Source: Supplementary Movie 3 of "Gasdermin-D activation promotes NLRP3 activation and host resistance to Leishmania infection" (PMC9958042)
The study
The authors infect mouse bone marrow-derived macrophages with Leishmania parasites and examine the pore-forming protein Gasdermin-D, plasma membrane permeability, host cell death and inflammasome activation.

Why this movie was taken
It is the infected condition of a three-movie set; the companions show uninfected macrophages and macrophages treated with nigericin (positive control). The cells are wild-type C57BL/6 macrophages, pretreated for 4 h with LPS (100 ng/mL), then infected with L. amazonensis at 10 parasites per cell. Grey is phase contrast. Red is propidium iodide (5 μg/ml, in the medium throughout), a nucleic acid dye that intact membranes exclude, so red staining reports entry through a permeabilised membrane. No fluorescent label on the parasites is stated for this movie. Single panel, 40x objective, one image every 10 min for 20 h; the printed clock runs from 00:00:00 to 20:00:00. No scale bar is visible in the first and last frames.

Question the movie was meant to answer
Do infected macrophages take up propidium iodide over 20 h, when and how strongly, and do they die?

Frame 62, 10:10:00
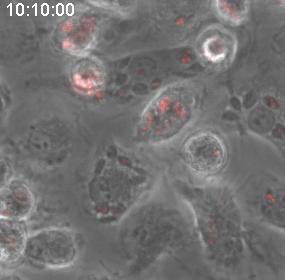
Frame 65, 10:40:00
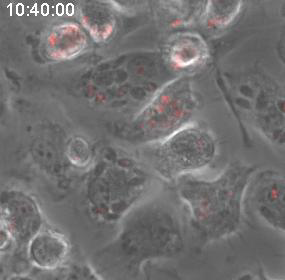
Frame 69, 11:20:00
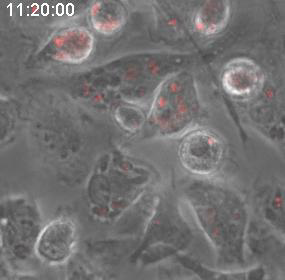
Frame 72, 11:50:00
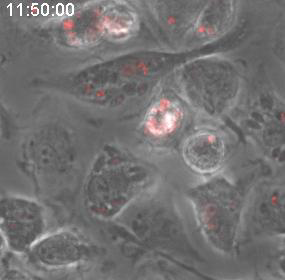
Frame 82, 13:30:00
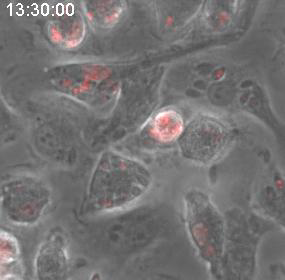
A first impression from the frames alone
A spread macrophage's nucleus takes up propidium for about ten hours, nucleolus first, without lysis. Seen: a faint spot inside the nuclear outline at 10:10 broadens by 11:20, fills a nucleus-sized area by about 12:00 and keeps brightening to 20:00. The cell stays spread and reshapes throughout. Known: propidium binds RNA as well as DNA, so early nucleolar signal fits slow entry. A wide opening normally stains a nucleus within minutes. Inference: dye influx is held very low for hours by few pores, intermittent pores balanced by repair, or a non-pore route. A sublethal leak this long is worth quantifying.

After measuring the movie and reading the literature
An infected macrophage's nucleus slowly takes up dye
In one still-spread macrophage (and less clearly a second, of seven spread cells) in a Leishmania-infected culture, a dye that intact cells exclude slowly filled the nucleus from about 10 to 20 hours without bursting the cell, but slow dye entry also occurs in nigericin-treated cells and in one rounded uninfected cell.

The cause of this slow staining cannot be tested in these movies, and one control partly speaks against linking it to the parasite. What is seen is still clear.

Propidium is kept out of intact cells and glows on nucleic acid. In the infected movie, 2 of 7 spread cells boxed at frame 108 have a nucleus-sized red patch, and 5 do not. In one, a flat cell full of dark oval bodies, the nucleus and nucleoli are plainly visible. It shows no red until about 10 h. A small patch then appears on the central nucleolus, covers most of the nucleus by about 12:30 and brightens to the end, from 0 to 57 display units, about 4.8 per hour. The cell stays spread and reshapes. The rise is uneven: it is fastest at first, and falls near 14:00, partly with the whole field. The frame stamped 10:00 is a copy of the 02:20 frame. The second cell is fainter, with its nucleus less well resolved.

The comparison movies narrow the meaning. Lysing nigericin cells gain 150 units or more within 10 minutes, 6 of 6, so the slow course is a different regime. But unlysed nigericin cells also show slow dim patches, in at least 6 cells, 3 traced. In the uninfected movie the large flat cell's nuclear region stays at 0, yet one rounded cell rises slowly from about 16 h. Slow entry is therefore not specific to infection; at most it is earlier, and in spread cells, in the infected field. Display gains may differ between movies.

Route is open. The target cell held red vesicles beforehand, so escape from vacuoles is possible, but two spread cells with foci have no nuclear patch. Few pores, flickering pores, repair and channels cannot be separated. 'Nucleolus first' may only mean that the nucleolus is brightest and passes the display floor first. Viability is judged from shape.

The source paper reports weak staining without death and calls permeabilisation early and transient. Supplementary Fig. 1 shows no extra LDH release at 24 h, consistent with no lysis. It does not describe a late nuclear course. The results can coexist, since the movie accumulates dye and the flow assay used a 30-min pulse. Related work shows permeable but unlysed macrophages, survivable gasdermin permeability and gasdermin-independent late permeabilisation with another Leishmania. This is a new case of a known kind, of modest interest.

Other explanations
1. Vacuolar or endosomal escape (about 0.3). For: the target cell carries red foci before its nucleus lights. Against: two other spread cells carry foci without a nuclear patch (largest 72 and 80 px at frame 108), so foci are not sufficient; nigericin cells have no comparable foci. Not excluded.
2. Non-specific slow leak in stressed, LPS-primed cells over 20 h, with light and dye exposure (raised to about 0.35, overlaps the best reading). For: one uninfected rounded cell shows a slow rise, and Fig. 2f shows fully red uninfected cells at 20 h. Against: that cell is rounded and starts about 6 h later; the uninfected large flat cell's nuclear region is 0 and no spread uninfected cell has a patch at frame 121. Equal display gain is unverified.
3. Early stage of slow death (about 0.3, compatible): the movie ends at 20 h and viability is unmeasured.
4. Patch in vacuoles over the nucleus (about 0.07): a granule passes beside it at frames 70-80, but the signal starts on the nucleolus and later follows the outline. No z-sections.
5. Display, compression or splice artefact as full cause (below 0.05): nearby controls stay near 0.

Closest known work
NEAREST: PMC9958042 (source, opened): same experiment, weak staining without death, called transient. Left as new: the roughly 10-to-20 h nuclear course in 1 clear and 1 probable spread cell.
PMC5682879 (opened, passages): permeabilised pyroptotic mouse macrophages take up dyes before lysis or with lysis blocked; motion stops at permeabilisation, unlike here.
PMC12501301 (opened, passages): propidium permeability through gasdermin-D can be reversible and survivable in THP-1 cells given nigericin, by flow; no infection or single-cell 10 h trace.
PMC13716562 (opened, passages): L. infantum in LPS-primed macrophages with SYTOX Green; delayed gasdermin-D-independent permeabilisation over days, and spontaneous staining in unprimed uninfected cells. Population counts, other species; supports non-gasdermin and non-infection rivals.
PMC6294780 (opened, passages): single-macrophage pyroptosis over minutes.
PMC8748731 (abstract only): gasdermin pores open and close over tens of seconds.

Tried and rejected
Rejected as full cause: drift or granule overlap, rising background, spliced frame. Positive control: lysing cells, jump of at least 150 units in one frame, 6 of 6.
Withdrawn from my first version: that the slow rise goes beyond the uninfected control. Tracing showed one rounded uninfected cell rising 0 to 46 over frames 97-121.
Not resolved: stepwise or steady uptake (10-min sampling, compression, the dip at 14:00); viability; route. Whether nigericin patches are nuclei was judged from shape only. Literature searches gave no direct match for slow nuclear propidium filling in viable macrophages.

